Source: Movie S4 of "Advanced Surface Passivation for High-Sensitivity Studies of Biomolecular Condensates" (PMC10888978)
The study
The authors coat hydrophobic glass with the surfactant Pluronic F127, add biotin-NeutrAvidin anchor points to hold condensates in place, and use these surfaces to image condensates made from purified proteins. No cells are present.

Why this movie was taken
It accompanies the single-molecule tracking of polySIM inside immobilized polySUMO/polySIM condensates. For tracking, 0.1% of polySIM carries the dye Atto 647N, shown here in blue; unlabelled protein is not visible. Imaging used inclined (HILO) illumination at 50 Hz (20 ms per frame), and the first 100 frames were discarded so that newly entered molecules were followed. Single small, pixelated field; coloured lines are presumably software (TrackMate) tracks. The paper classes tracks by average velocity, with a 3 µm/s cutoff; this movie's colour key is not stated. Printed clock in ms, 0 to 440 in the supplied frames. No scale bar; the field's position in the condensate is not stated.

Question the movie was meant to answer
How do individual labelled polySIM molecules behave over time within a condensate?

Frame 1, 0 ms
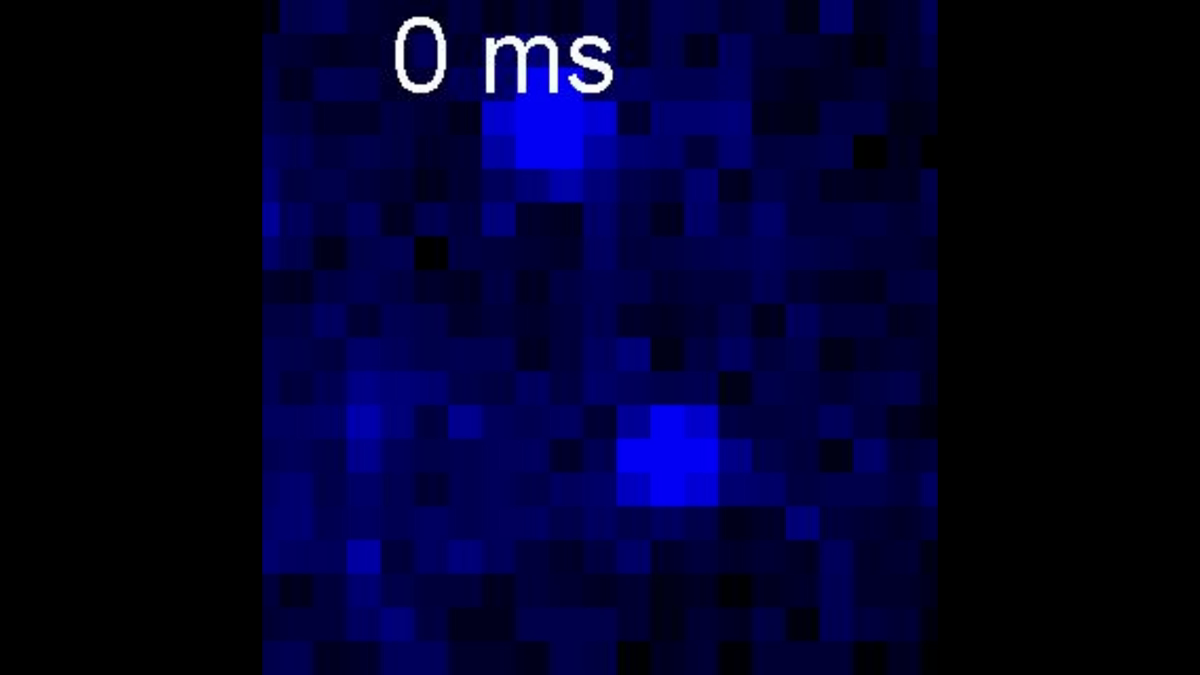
PolySUMO and polySIM are chains of repeated modules, SUMO domains on one and short SUMO-interacting motifs (SIMs) on the other; an earlier study of this synthetic pair used five SUMOs and ten SIMs, with a single contact binding at only 15-20 µM (PMC10859935). Each contact is therefore weak and probably short-lived, but many contacts per chain crosslink the two proteins into a dense liquid-like network. A polySIM chain should stay local while several of its motifs are bound, and travel further when enough contacts release together. Biotin-NeutrAvidin anchors hold the whole condensate still, so movement seen here should mostly be that of molecules within it. The experiment asks whether individual chains stay confined, roam, or switch between the two.

At the start, two labelled polySIM emitters stand well apart, with no tracks drawn yet. Companion recordings of the same field place both in one large condensate, one chain well inside it and the other close to its rim. The crowded protein between them is unlabelled, so the dark space is not empty. Each is probably a single molecule, given 0.1% labelling and the earlier bleaching, although brightness alone cannot exclude two dyes close together. Both signals are compact, which suggests that neither chain moved far during the 20 ms exposure, as expected if the network is restraining them. A fast chain would smear into the background, so the weak patches elsewhere could be blurred or out-of-focus molecules, or simply noise. One frame cannot show mobility.

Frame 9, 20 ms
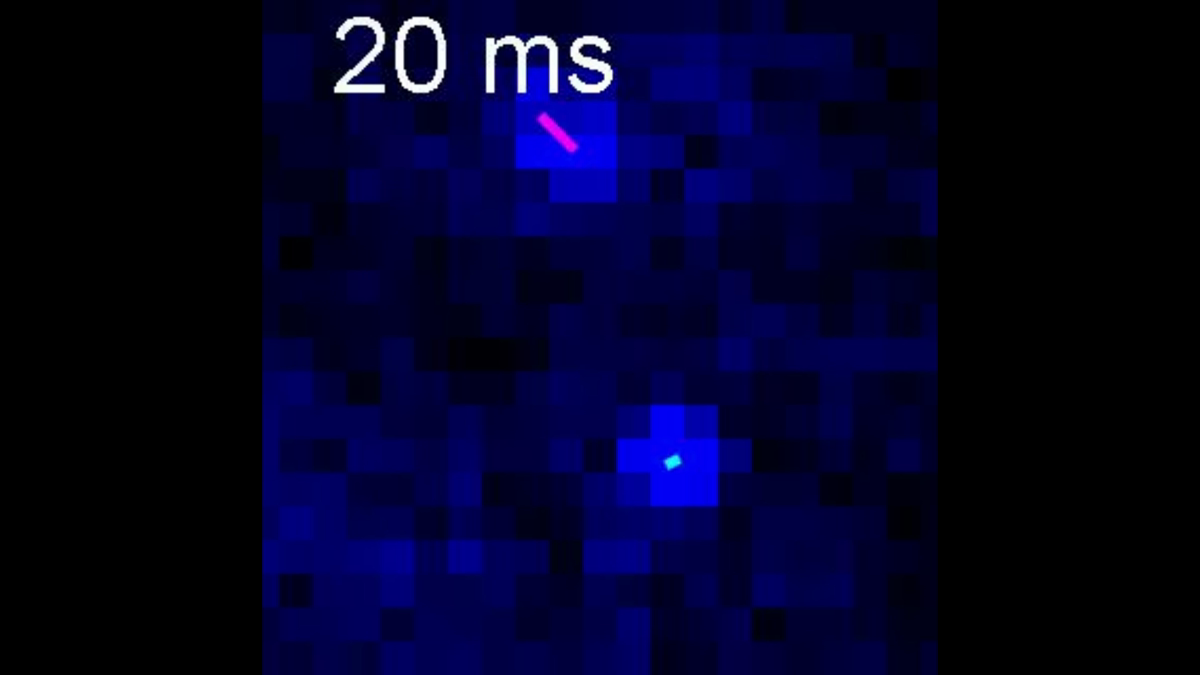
The two polySIM chains already behave differently: one shifts through the network while the other stays almost in place. Over 20 ms the track of the chain inside the condensate advances roughly 1.2 pixels, whereas that of the chain near the rim covers only about half a pixel, which localization error alone could produce. Drift of the whole condensate would have carried both, unless the still chain is fixed to the glass; companion recordings show this condensate keeping the same outline, so the difference points to motion within it.

The mobile chain probably has fewer SIMs engaged with SUMO at this moment, or sits in a locally looser mesh, while the other is probably held by several contacts or by the condensate's edge. A single step cannot separate these states from chance in diffusion. The mobile chain's signal also dims, which could mean blur from motion during the exposure, a move out of focus, or dye fluctuation. The weak patches did not persist in place, so they are more likely noise or fast molecules than slow out-of-focus ones.

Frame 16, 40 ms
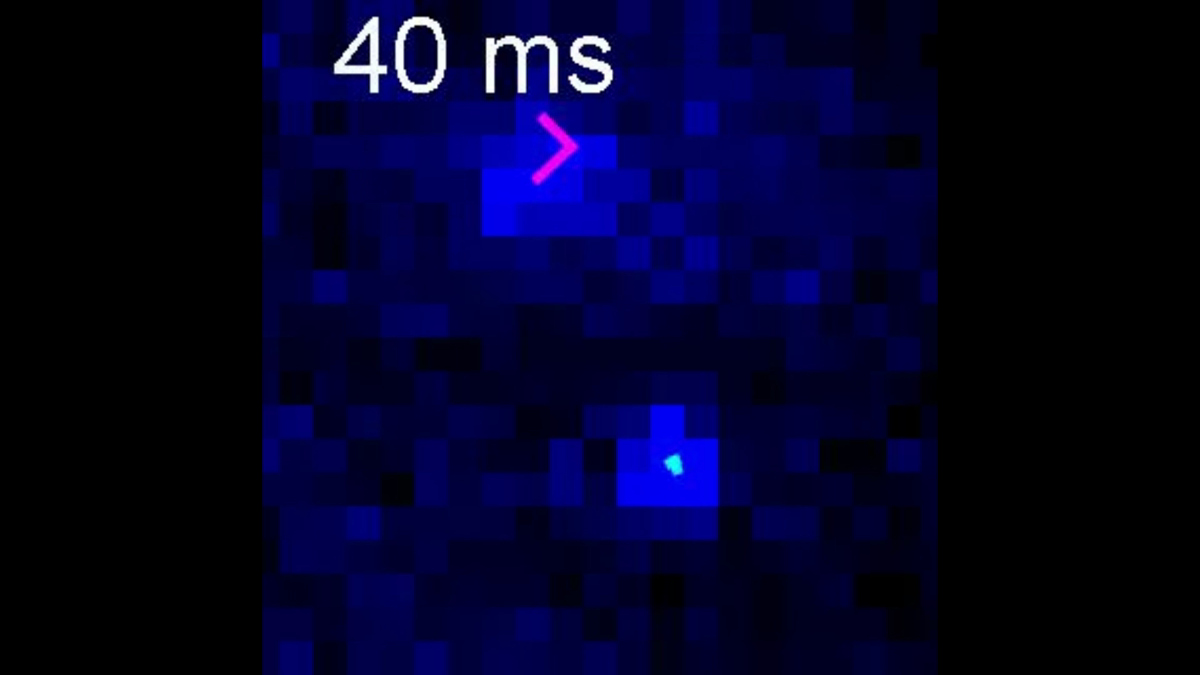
The more mobile polySIM chain keeps moving through the network but changes course, as thermal diffusion would produce. Its second step, about 1.4 pixels, is similar in length to the first yet turns by roughly a right angle, leaving it a little under two pixels from its start. Two successive long steps make a lucky single jump less likely and suggest that this chain is loosely held for at least 40 ms. Its signal is now broad and uneven, which favours movement during the exposure over simple dye dimming, although defocus could contribute.

The other chain stays compact and bright, shifting only about 0.4 pixel, still within plausible localization error. Individual SUMO-SIM contacts can break and re-form while the remaining ones hold the chain in place, so its stillness need not mean permanent bonds. A locally dense patch of network, the condensate's edge, which lies close by, or sticking to the coated glass could also hold it; these frames cannot distinguish them.

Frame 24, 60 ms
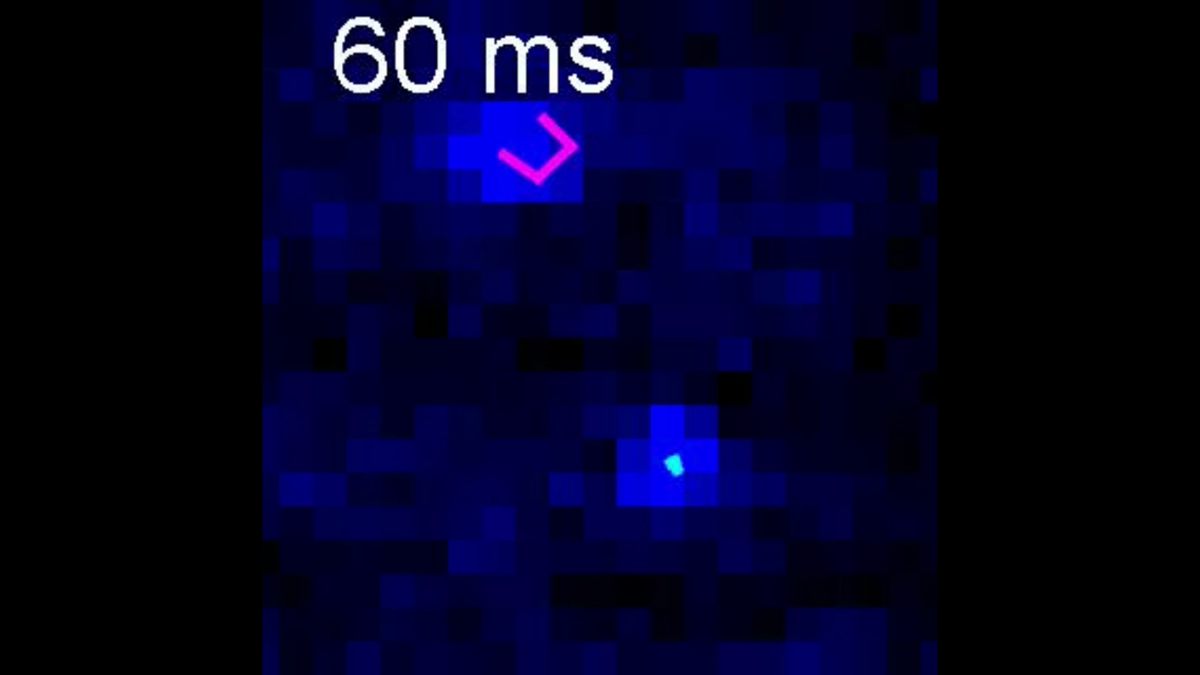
The mobile polySIM chain is still moving, but it is now doubling back and exploring a neighbourhood of the network rather than crossing it. Its third step is again about 1.4 pixels with another near right-angle turn, so after roughly 4.3 pixels of path it lies only about 1.6 pixels from its start. This could be a chain tethered by a few SUMO-SIM contacts or caged by surrounding mesh, but free diffusion also doubles back often, and three steps cannot tell these apart.

The chain's signal has become compact and bright again, so the earlier fading was reversible and not bleaching. The chain probably moved less within this exposure or returned to focus, though dye fluctuation remains possible.

The other chain shows no resolvable new displacement. Its continued stillness beside a moving chain strengthens the case for different local restraint, whether by SUMO-SIM binding, denser network or the surface.

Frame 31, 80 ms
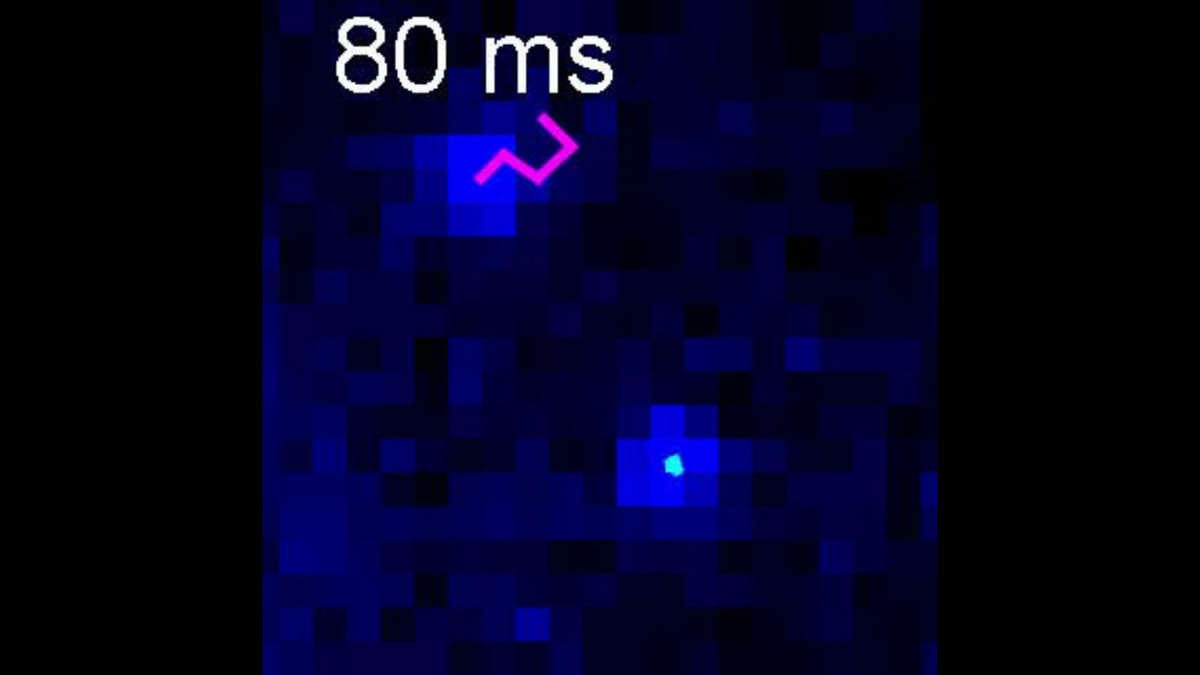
The mobile polySIM chain is now moving away from its starting area, so the 60 ms reading that it was exploring one neighbourhood looks premature. Its fourth step, about 1.1 pixels, is slightly shorter than the others and again turns sharply, but it leaves the chain about 2.7 pixels from its start, the farthest yet. Four randomly directed steps of this size would typically give about that net distance, so ordinary diffusion explains the path without a cage or a fixed tether. A looser cage wider than this path remains possible. The chain is probably exchanging SUMO partners as it goes, so that no set of contacts holds it for long, though binding itself is not visible.

The other chain still lights nearly the same pixels, and its whole 80 ms track fits within about half a pixel. Neither chain has switched behaviour, so whatever holds the still one outlasts four exposures.

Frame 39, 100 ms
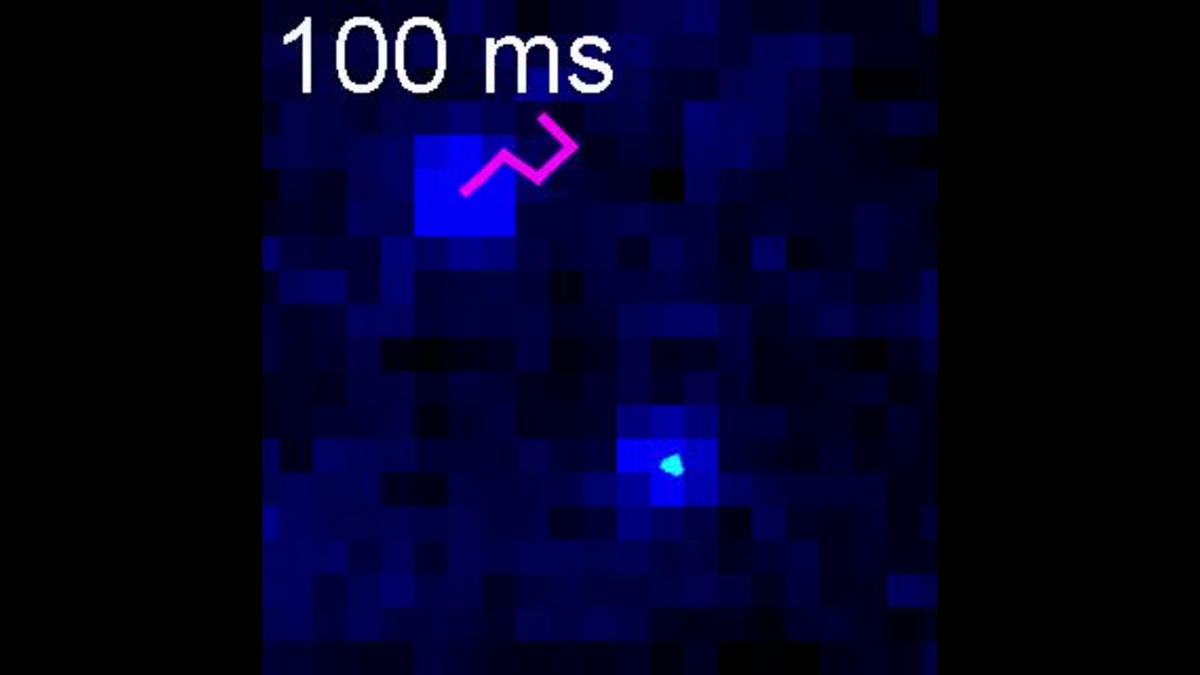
The mobile polySIM chain has slowed sharply: its fifth step is only about half a pixel, against 1.1 to 1.5 for the earlier four. It continues in the same direction as the last step and now lies about 3.3 pixels from its start, again the farthest yet. Its signal is brighter and fills a compact block, as expected if it moved little during the exposure. More of its SIMs may have engaged SUMO at once, or it may have entered a tighter part of the mesh. However, a freely diffusing chain with its earlier step sizes would make a step this short about one time in seven, so capture needs several more short steps to support it.

The still chain dims somewhat yet stays in place, its track still within about half a pixel. Its dimming without lateral movement probably reflects dye or photon fluctuation, or slight defocus, which weakens the use of brightness alone as evidence of motion in either chain.

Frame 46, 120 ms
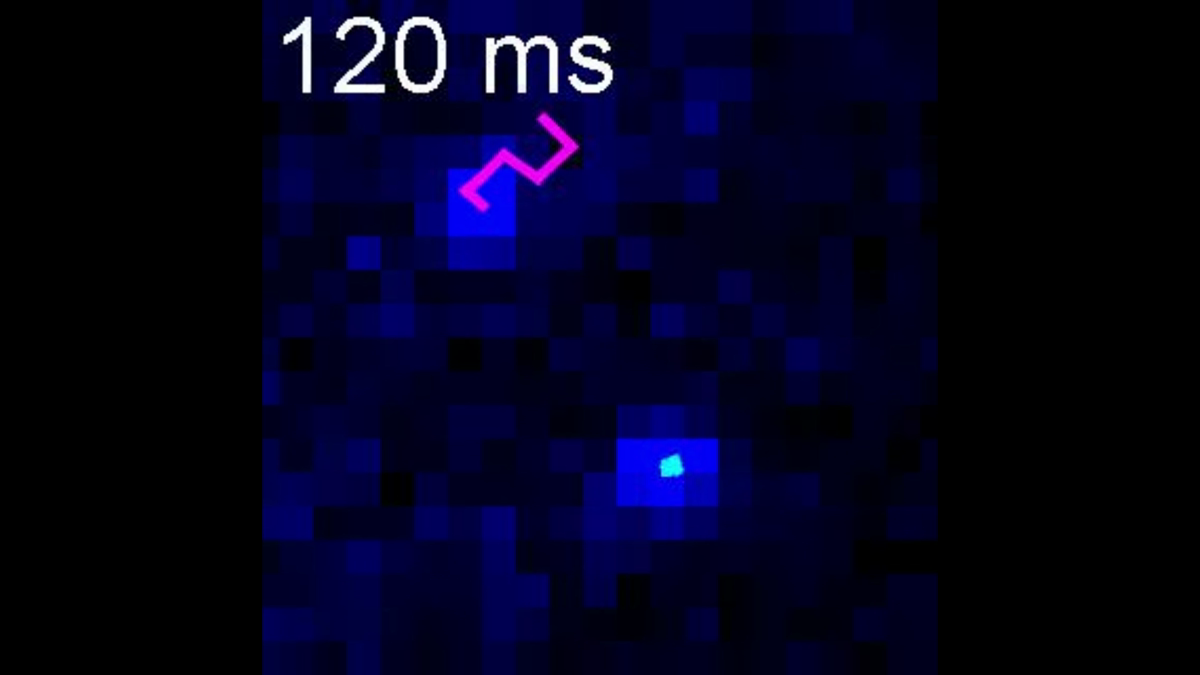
The mobile polySIM chain is still in its slower phase. Its sixth step, about 0.8 pixel, again falls short of the first four, and a turn of roughly a right angle leaves it no farther from its start, still a little over three pixels away. At its earlier step sizes, free diffusion would give two steps this short in a row only about one time in twenty-five, so partial capture gains some support, though picking out the slow pair afterwards weakens that figure. The chain has probably engaged more SUMO partners or entered denser mesh. It is not yet as restrained as its neighbour, since this step exceeds the still chain's whole scatter of about half a pixel. Its signal has shrunk to a compact core, consistent with little movement during the exposure.

The still chain has brightened again in place, so its dimming at 100 ms was a reversible fluctuation, not bleaching or release.

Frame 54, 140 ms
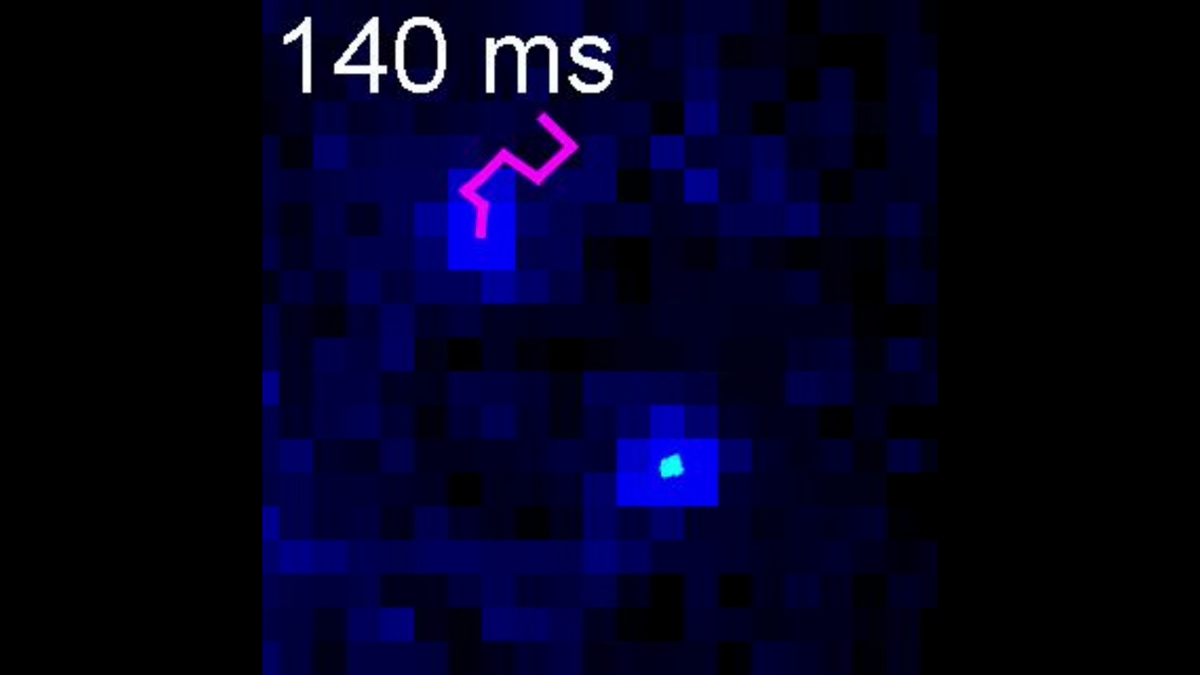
The mobile polySIM chain has picked up again and is spreading further through the network, so the partial capture suggested at 120 ms now looks weaker. Its seventh step, about one pixel, is longer than the previous two and close to the fourth. At the chain's early step sizes, free diffusion would make a step this short about two times in five, so no special binding event is needed. If extra SUMO-SIM contacts did slow it, they held for only a few tens of milliseconds and never stopped it.

The chain now lies about four pixels from its start, its farthest yet. That fits unconfined diffusion and makes a small cage less likely. Its bright core is longer along the step than across it, as expected if it moved during the exposure, though pixelation limits that reading.

The still chain keeps its position within about half a pixel, so its restraint has lasted at least 140 ms.

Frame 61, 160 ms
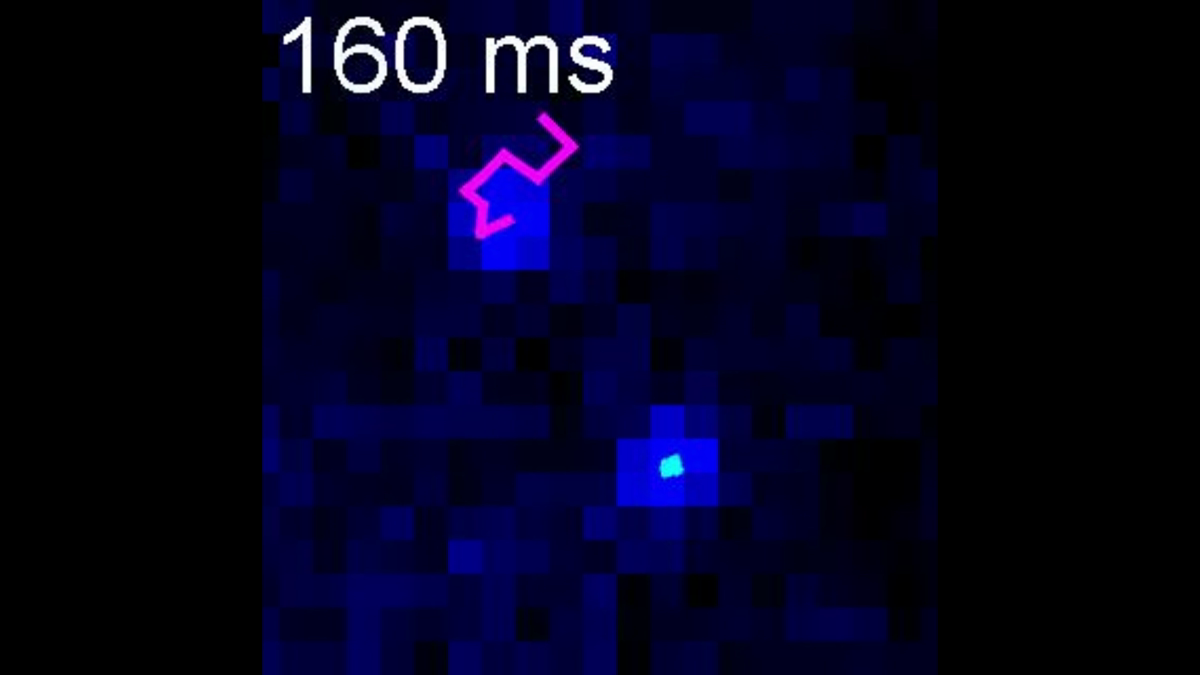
The mobile polySIM chain has turned back through the network. Its eighth step, about one pixel, reverses course by some 120 degrees and brings it from about four pixels to a little over three from its start. The bright block moves with the track, so this is real movement. Random exchange of SUMO partners would produce such reversals without a tether or barrier. After eight steps, the net distance is close to what independent, randomly directed steps of these lengths predict.

The recovery hinted at in step seven holds, as step lengths have risen steadily since the half-pixel minimum at 100 ms. The last four steps remain shorter on average than the first four, but so few steps cannot establish a change in binding.

The still chain lights the same pixels at much the same brightness, its track within about half a pixel. The contrast between the two molecules has now lasted 160 ms, with neither clearly switching state.

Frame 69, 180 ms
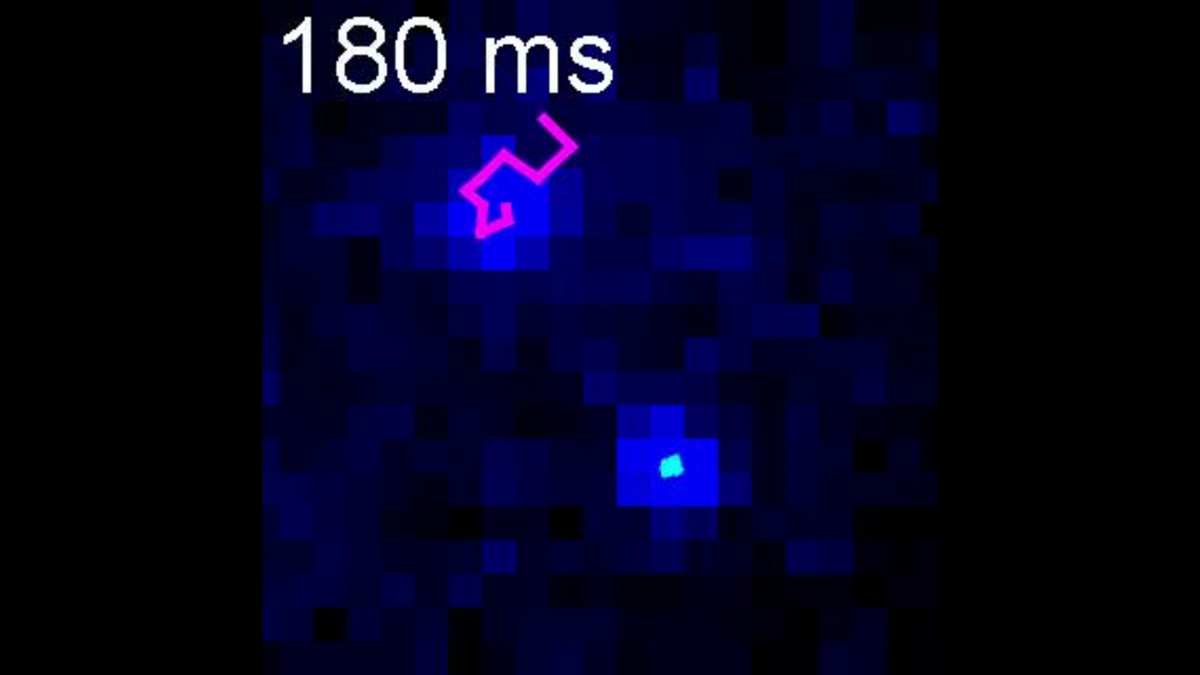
The mobile polySIM chain has barely moved this time, and its recent path is a small loop within the network rather than further spread. Its ninth step is only about half a pixel, matching the short step at 100 ms and no larger than the still chain's whole scatter. It now lies about 2.8 pixels from its start and well under a pixel from where it was at 120 ms.

The steady recovery in step length that I described at 160 ms has therefore not continued. The last five steps average about 0.8 pixel against nearly 1.4 for the first four, so slower motion through denser mesh or with more SIMs engaged is plausible again, though so few steps could still be chance. The chain's signal has gained a broader dim halo, consistent with slight defocus; motion in depth would be missing from this flat track.

The still chain brightens without moving, so its restraint now spans 180 ms.

